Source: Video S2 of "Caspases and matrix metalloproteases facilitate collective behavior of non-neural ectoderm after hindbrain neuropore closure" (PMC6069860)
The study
The authors film neural tube closure in mouse embryos cultured outside the uterus, looking at the mid-hindbrain neuropore (MHNP), the opening in the future brain where two closures meet. They track cells around it and test the roles of caspases and matrix metalloproteases with inhibitors.

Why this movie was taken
It is the basic description without inhibitor. Embryos are H2B-EGFP transgenic (129S1-C57BL6 mixed background), dissected at 8.5 days post-coitum, so nuclei are labelled (shown in grey) and single cells can be followed. Three panels run side by side, each with its own clock in minutes; they are probably three embryos, but this is not stated. The paper describes dorsal views as maximum projections of confocal stacks (4 µm z-steps), one stack every 4 min. Clocks read 0 min at the first frame and 476 min at the last usable one. XY drift was corrected by software, so panel edges may shift. A scale bar is drawn at right; its length is not given for the movie.

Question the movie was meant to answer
How do individual cells around the neuropore behave over the hours of imaging?

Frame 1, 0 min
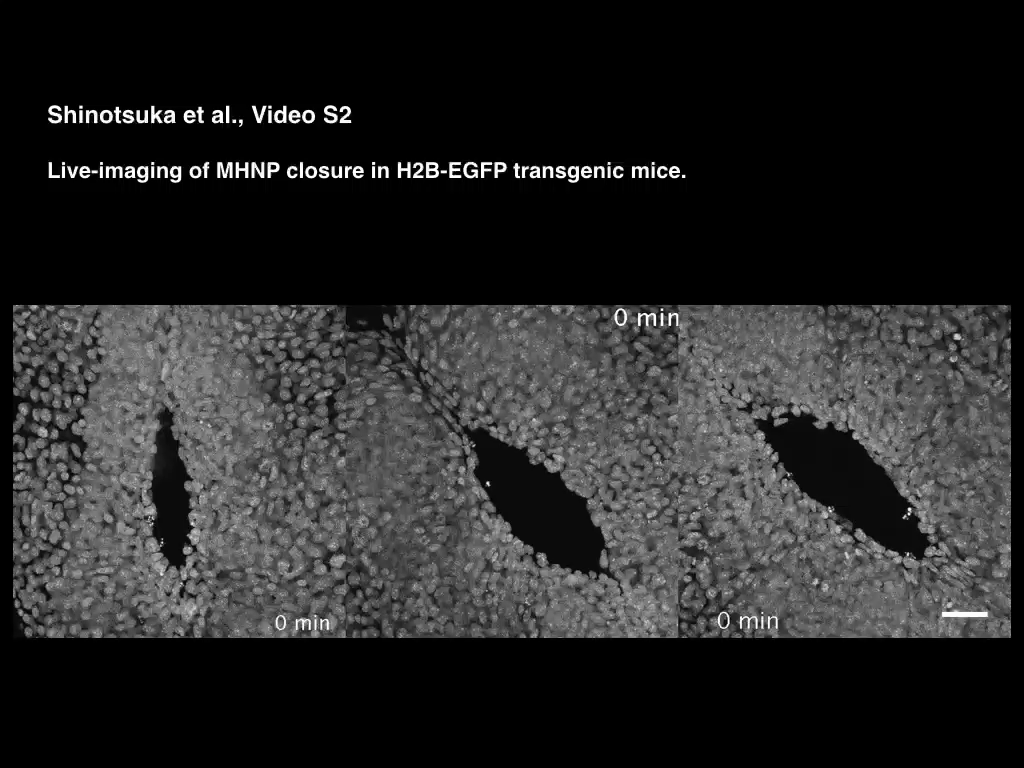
The mouse hindbrain is in the last phase of closing its neural tube, and each panel shows the gap still to be sealed, the mid-hindbrain neuropore. The gap is rimmed by neuroepithelium that will form the brain wall, continuous with surface ectoderm that will cover it, with mesenchyme beneath. In other work on this neuropore, the neural folds have already risen and met at both ends; a thin layer led by surface ectoderm then extends over the lumen, using an actomyosin purse string and directed cell movement, while the side walls stay apart (PMC8126771). The rim row here is therefore probably surface ectoderm. H2B-EGFP marks chromatin, so the movie can report nuclear movement, shape, division and fragmentation, but not the actin, membranes or matrix that drive them. Tracking will test whether rim cells keep their neighbours, move along the edge or die; this untreated series is the baseline for caspase and metalloprotease inhibition.

All three neuropores are still open but already narrowed to pointed ellipses, the first being the slimmest. Nuclei line the rim almost continuously, and elongated nuclei trail from the upper tip of the second opening, probably along a recently joined midline. Small, very bright specks at the rims are probably condensed chromatin from dying cells, though debris is possible. Because the projection merges depths, layer identity is uncertain. One frame cannot show closure speed or cell movement.

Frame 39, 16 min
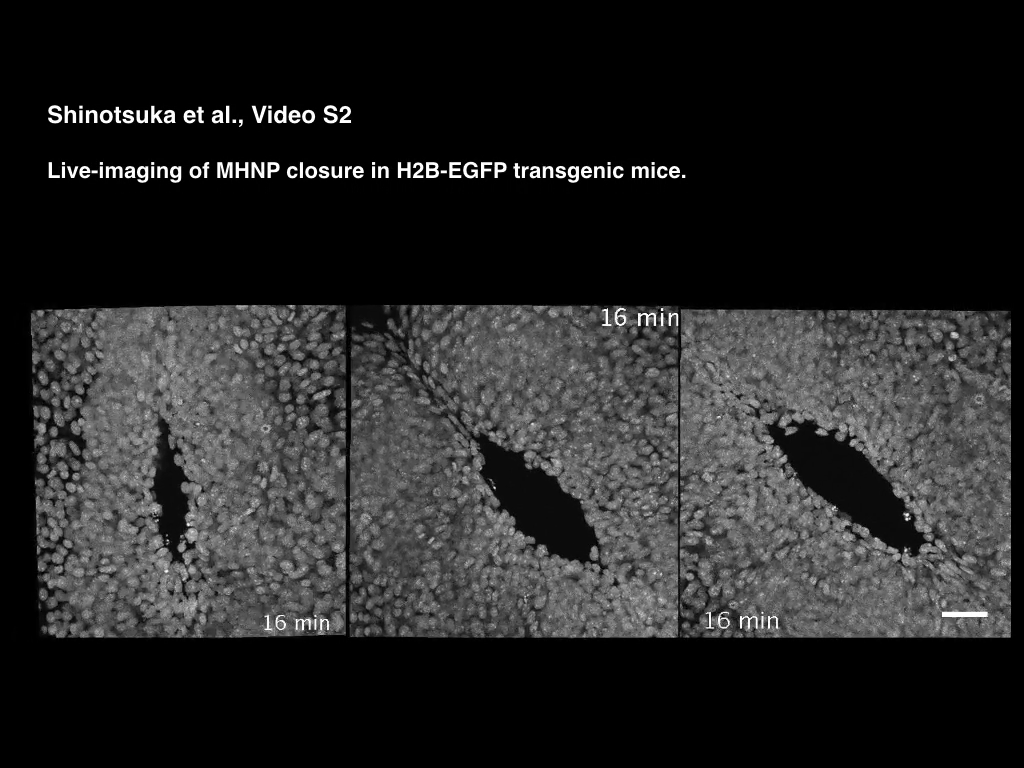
The rim cells are closing the neuropore from its sides and its tips. Over 16 min the three openings lose about a third, a quarter and a fifth of their area, becoming both narrower and shorter, most clearly in the first, whose upper end tapers to a slit as rim nuclei converge. The rim stays lined with nuclei, and most of the surrounding tissue keeps its arrangement as it shifts, while cells beside the gap move further than this shared motion. The tissue therefore advances as a coherent sheet led by its edge, not by cells scattering into the gap. Zippering at the tips combined with rim tension or crawling would fit, but nuclear label cannot separate these forces. Drift correction tilts the panels, but a tilt alone cannot account for losses this large.

The bright fragments at the first and third rims persist, which fits dying cells or their remnants not yet cleared, and shows that the rim advances alongside them. A ring of chromatin in the tissue beside the first opening also persists, with a second, less regular one nearby; these are probably mitotic cells in prometaphase seen end-on, though no separation of chromosomes is visible.

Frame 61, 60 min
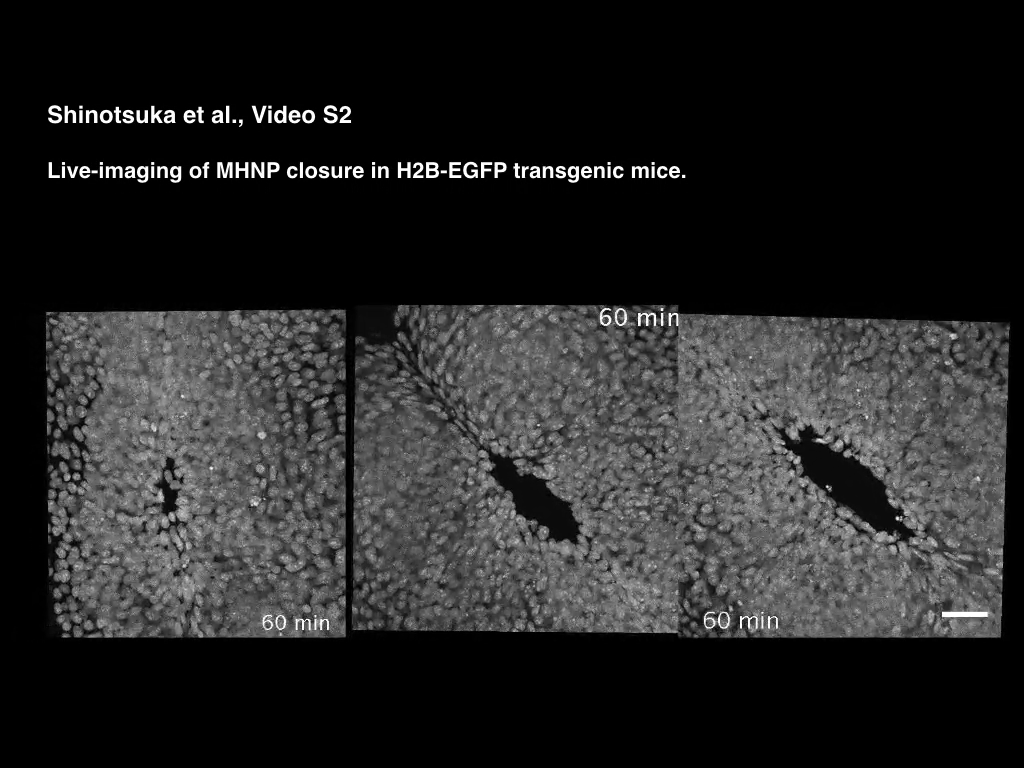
The rim cells have nearly sealed the first neuropore, which falls to less than half its length and about an eighth of its area in 44 min. It shortens steadily from both tips while its sides approach, so zippering and lateral convergence act together. Rounded rim nuclei bulge into the remaining gap, and behind the lower tip elongated nuclei line up along the midline, probably rim cells brought together as the edges met. The second opening also shrinks, by more than half in area, and the file of elongated nuclei still leads into its upper tip. The third narrows more slowly, losing under 40% of its area and little of its length, perhaps because it began wider.

The surrounding tissue follows inward as a sheet in all three embryos, which favours collective movement over migration of the rim cells alone.

Bright fragments on the first rim are mostly gone, either engulfed or shed, whereas some persist at the third. Beside the first opening the chromatin ring keeps its hole until about 44 min, then becomes a compact bright body that stays single to 60 min. This could be chromosomes gathering on a spindle seen end-on, or apoptotic condensation, which can also pass through a ring stage. A nearby cluster of fragments suggests death away from the rim.

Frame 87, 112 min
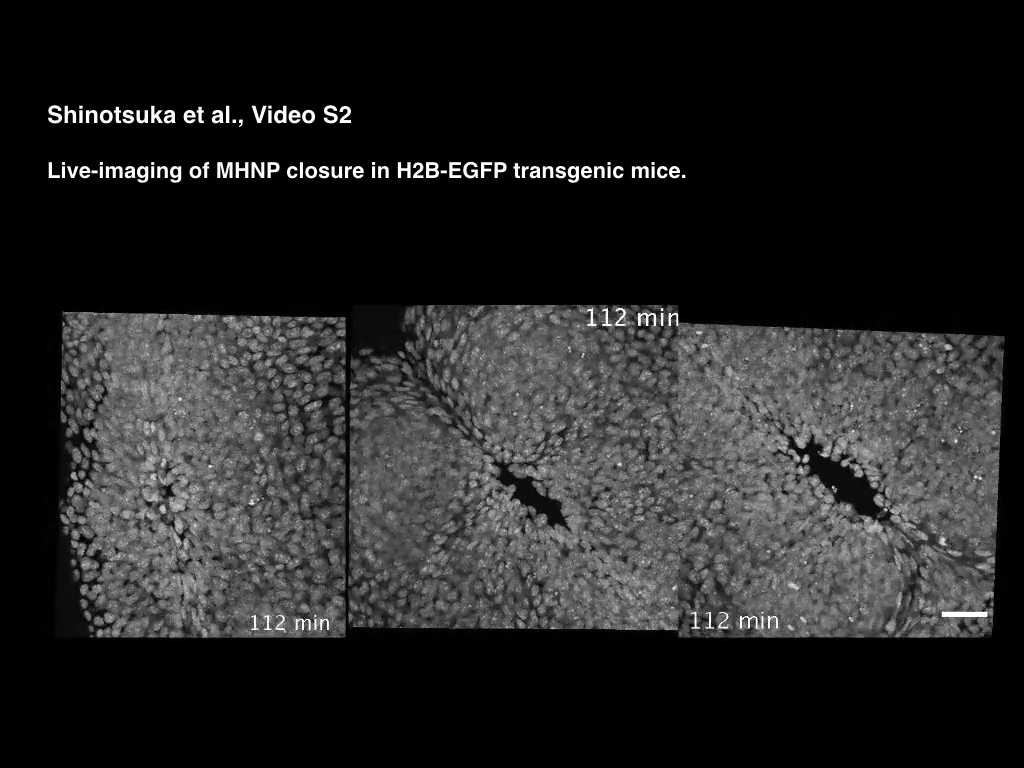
The first neuropore has all but sealed, its rim cells drawn in around one small point. Its slit shortens quickly until about 84 min, then the last gap dwindles to a tiny spot ringed by rounded nuclei, like a rosette. In the mouse spinal region, surface ectoderm cells form a similar half-rosette at the zippering point (PMC7008250). A shrinking rim cable or crowded cells meeting head-on could also produce this; histone label shows neither actin nor whether the spot is still open.

The second and third openings each lose more than half their area, but only about a quarter of their length, so their sides now approach faster than their tips. Bead-like nuclei stay along the third rim as it narrows, suggesting that the edge advances as a cohesive row. Behind its lower tip, elongated nuclei form a more distinct stream along the midline and fan outward, perhaps surface ectoderm stretched or realigned as the edges join.

One cluster of fragments at the third's lower tip disperses while another stays on its flank, so clearance is uneven. Beside the first opening, the condensed body dims from about 84 min and broadens into a nucleus-sized, textured one, while the second ring-shaped nucleus turns lobed. Loss of condensation favours a mitosis ending with daughters stacked in depth, though no separation is seen and abnormal or dying nuclei remain possible.

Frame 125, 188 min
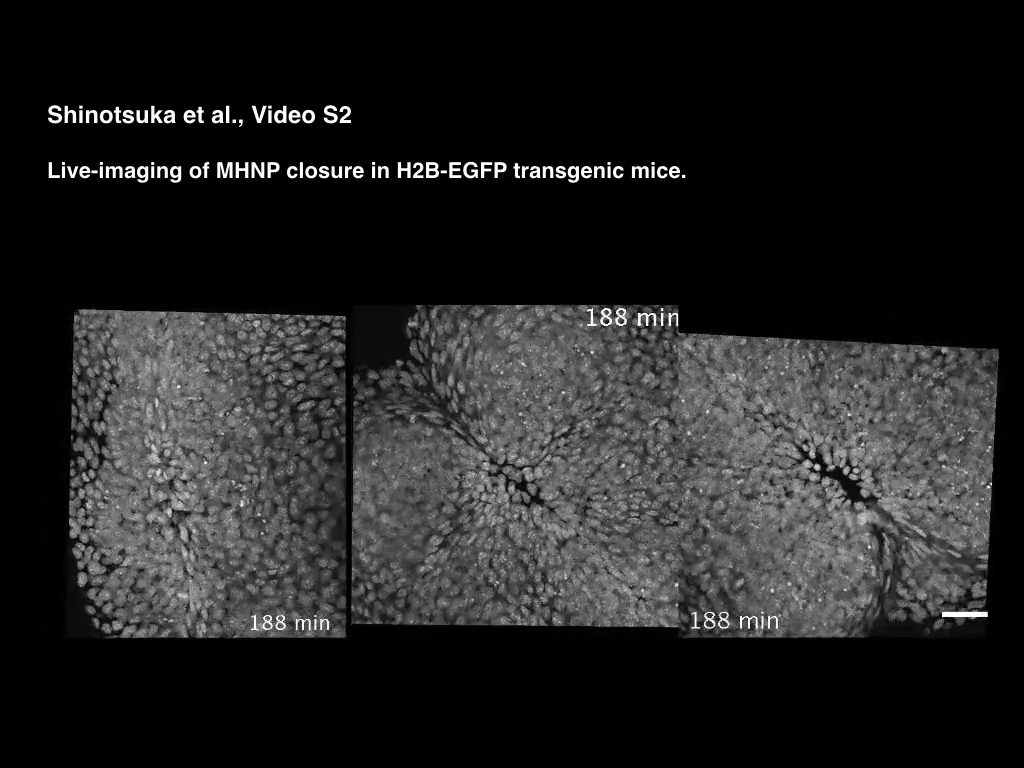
The two remaining neuropores keep closing, in different proportions. In the third embryo the gap more than halves in width but loses less of its length, so lateral convergence outpaces zippering. Its rim nuclei stay rounded and close-packed, while those just behind, clearest on the upper flank, become elongated pointing into the gap. Their cells are probably being drawn or crowded inward, by rim tension or by pushing from behind. In the second, length and width both fall by about half to 176 min as the narrow upper end closes; opposing rim nuclei then nearly touch, leaving small pockets, which may mean contact at several points as well as at the tips. Fusion of membranes cannot be seen. The first embryo's last spot disappears by about 140 min, and the rosette gives way to a more linear midline file of nuclei, a sign of rearrangement after contact.

The inward convergence of surrounding tissue slows and stops in all three embryos, as if the pull or crowding that carried it were spent.

Death and division continue meanwhile: a fragmented body lingers at the third rim for about an hour, bright specks increase in its upper flank, and near the midline stream one condensed chromatin mass becomes a pair within 12 min, probably anaphase.

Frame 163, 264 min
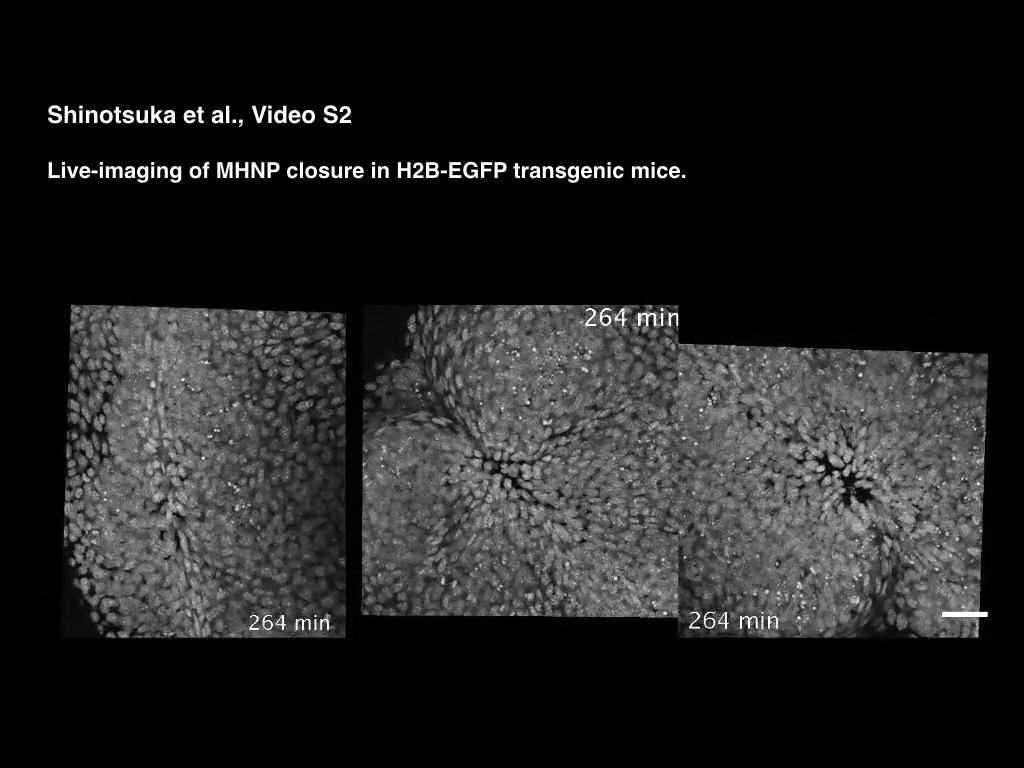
The third neuropore now closes as the second did, with opposing rim cells meeting partway along the slit and not only at its tips. Their rounded nuclei interdigitate across the middle by about 236-244 min, leaving an upper pocket and one star-shaped space near the lower end. The nucleus-free area then stops falling and widens by roughly a quarter to 264 min, so the final step is held up or briefly reversed. Nuclei around it are elongated and point inward like spokes, consistent with cells drawn or crowded toward a common point; a contracting rim would do this, but so would pushing from behind.

The tissue around all three sites, which had been converging, now spreads slightly, and this would tend to pull the last spaces open. Embryo growth, fluid pressure beneath the new roof or a change in tilt could explain the spreading.

In the second embryo, the pockets persist for over an hour as nuclei converge around them, so some may be nucleus-free cytoplasm and not open gaps. Around the first seam, elongated nuclei form a longer midline file, so cells continue to realign after apparent closure.

Bright specks roughly double in the second embryo's upper fold, probably death away from the rim, though depth changes could expose existing fragments.

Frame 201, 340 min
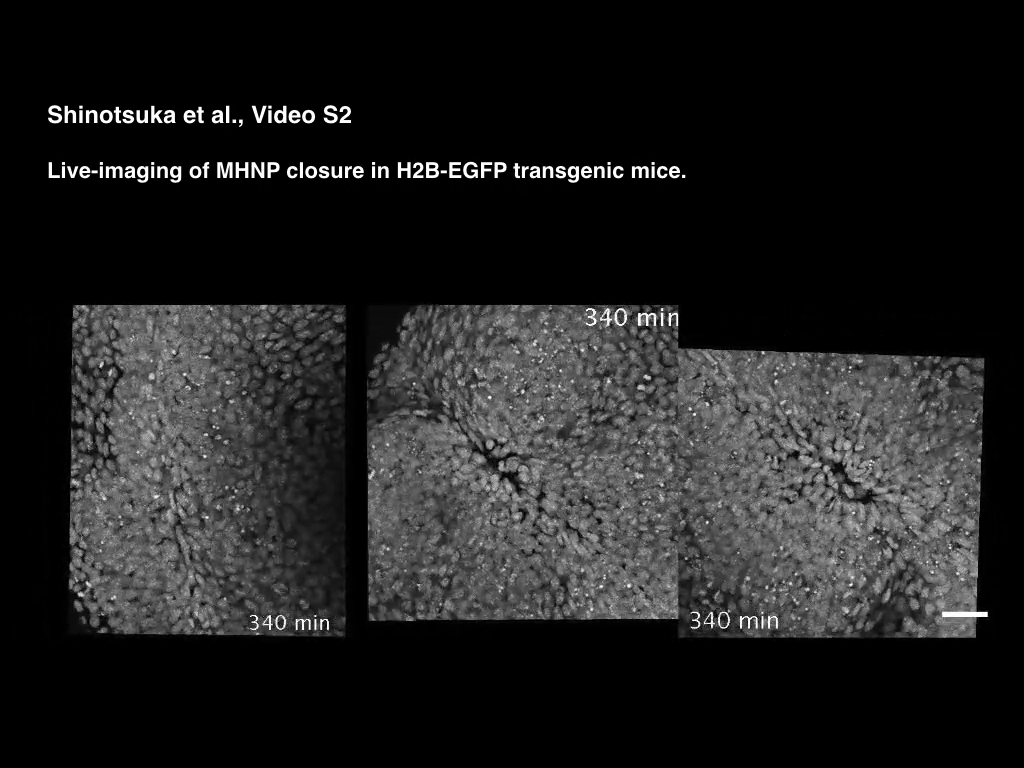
The two unfinished sites now diverge. In the third embryo the star-shaped space flattens into a narrow slit by about 288-300 min as opposing rim nuclei approach, and the slit keeps losing area to 340 min, about half since 264 min, partly because nuclei bulge into it and a dimmer one appears in its floor. In the second embryo the pockets roughly double in area from about 276 min and extend into a longer diagonal row between rounded nuclei. The tissue around it is also spreading fastest of the three, so pockets may be stretched open, or reveal cytoplasm as nuclei move apart. Cells at both sites are probably still rearranging along the future midline.

Elongated nuclei converging on the second and third sites become less conspicuous, perhaps because those cells relax or reorient, though a shift in sampled depth could hide them. The first embryo's midline file likewise fades above but remains clear below, so its alignment may be partly transient.

Bright fragments beside the first seam increase by about half, suggesting that death continues away from the joined edge, or that clearance there is slow. Cells still divide: in the looser tissue lateral to the seam, one nucleus condenses at about 300 min, holds a metaphase plate for some 20 min, and is in anaphase by 340 min.

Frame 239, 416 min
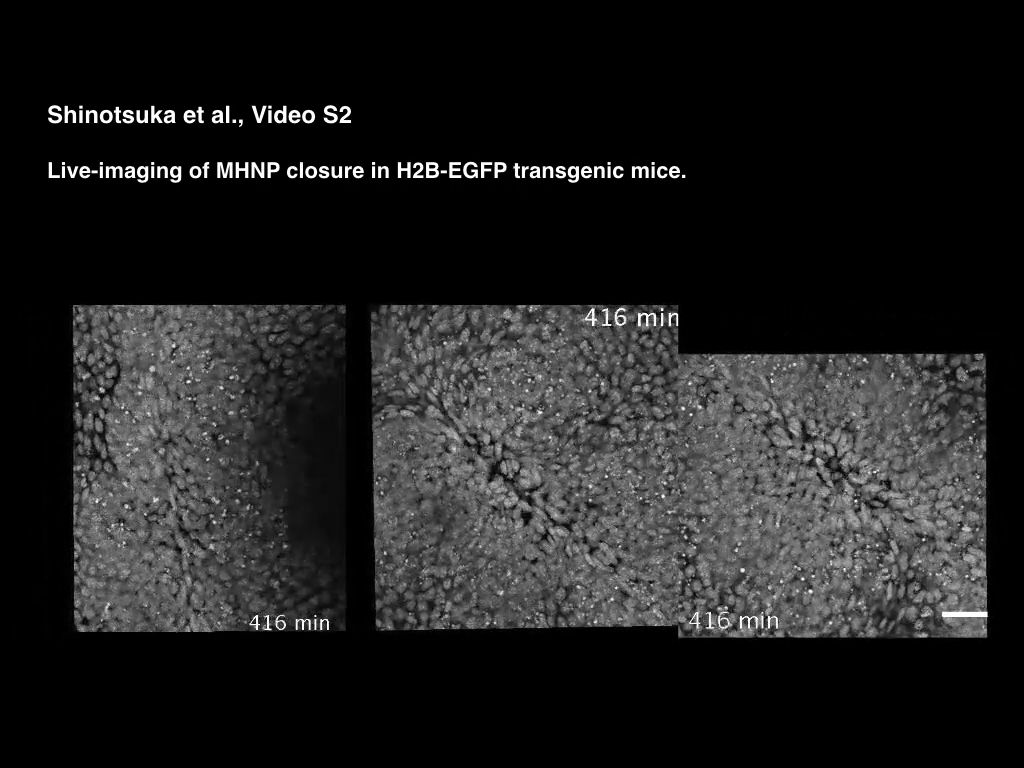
The third embryo's rim cells now come together over the last slit, continuing its slow narrowing. The slit breaks into smaller spaces by about 352-364 min, and by 376-388 min nuclei from both flanks occupy most of it. By 416 min only small nucleus-free pockets remain, much like those in the second embryo, and nuclei surround the largest in a small rosette. Large nuclei line both sides of this seam, many elongated and slanted toward it. Elongated nuclei are conspicuous again, so their earlier fading was not a lasting relaxation. Cells are probably intercalating or being pulled across the midline, but histone label cannot show whether the epithelia have fused.

The second embryo's pockets change shape between rounded nuclei but keep nearly the same total area throughout. With little net loss, they look more like cytoplasm or persistent crevices than a gap being sealed, though continued spreading of the surrounding tissue could also hold them open. The row of seam nuclei nevertheless extends further along the midline.

The first seam keeps its lower midline file, but bright fragments in the tissue on both sides increase by more than half. Death there is probably accelerating or outpacing clearance, well after the edges met.

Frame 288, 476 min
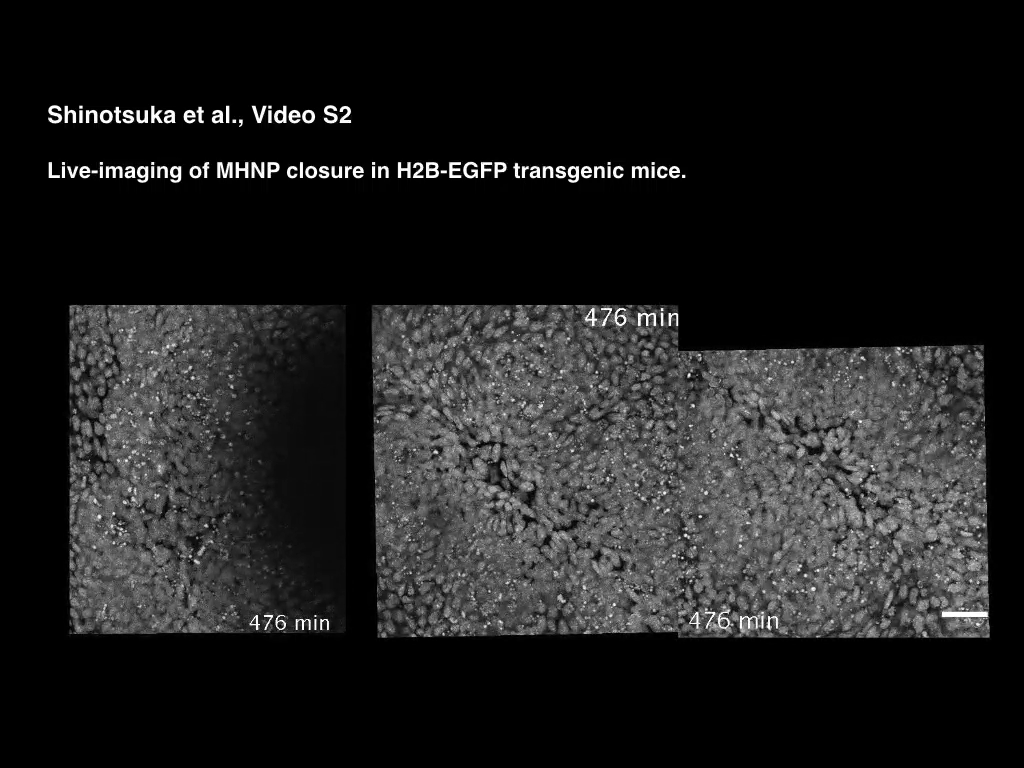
The midline cells are now remodelling seams that had already come together, with no clear further closure in any embryo. Nucleus-free pockets persist along the second and third seams and widen somewhat in both. In the third they are again conspicuous beside a cluster of rounded nuclei, so its last spaces have not been steadily filled. Small crevices or nucleus-free cytoplasm remain possible, and nothing here proves that the epithelia have fused. The tissue around the seams is still spreading gently, which could stretch them. The rounded nuclei suggest that midline cells stay distinct from their neighbours after the flanks meet, perhaps because they are still exchanging contacts.

In the first embryo, the lower midline file becomes less continuous as spaces open between its nuclei, consistent with its alignment being transient. Beside one such space, a compact bright spot at 464 min is joined by a row of beads at 468 min, which by 476 min has become a rod next to a separate bar. Lying among many small fragments, this is at least as likely to be a dying cell's chromatin as metaphase or anaphase. Fragments near the seam rise by nearly half again, so death or slow clearance continues, although part of this fold has left the imaged depth, making counts unreliable.

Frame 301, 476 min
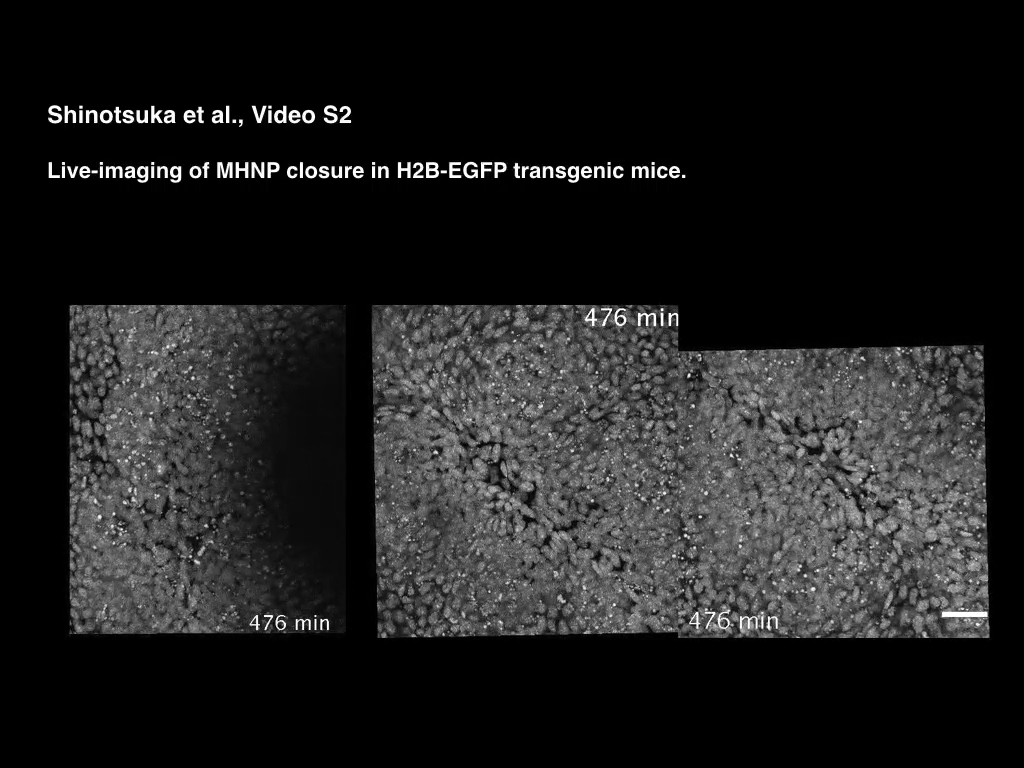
No biological time passes here: all three clocks stay at 476 min and every nucleus keeps its place, so this is the final time point held on screen. The unchanged seams therefore cannot be taken as evidence that the midline cells have settled or that closure has stalled. The chromatin rod and bar beside the first seam also remain unresolved. Without a later stack, I cannot tell whether they are separating chromosomes or the pieces of a dying cell.

The recording ends with rim cells from opposing edges brought together in all three embryos, small nucleus-free pockets still lying along the second and third seams, and chromatin fragments scattered in the flanking tissue. Whether the epithelia fuse, the pockets fill or the fragments are cleared lies beyond this movie.

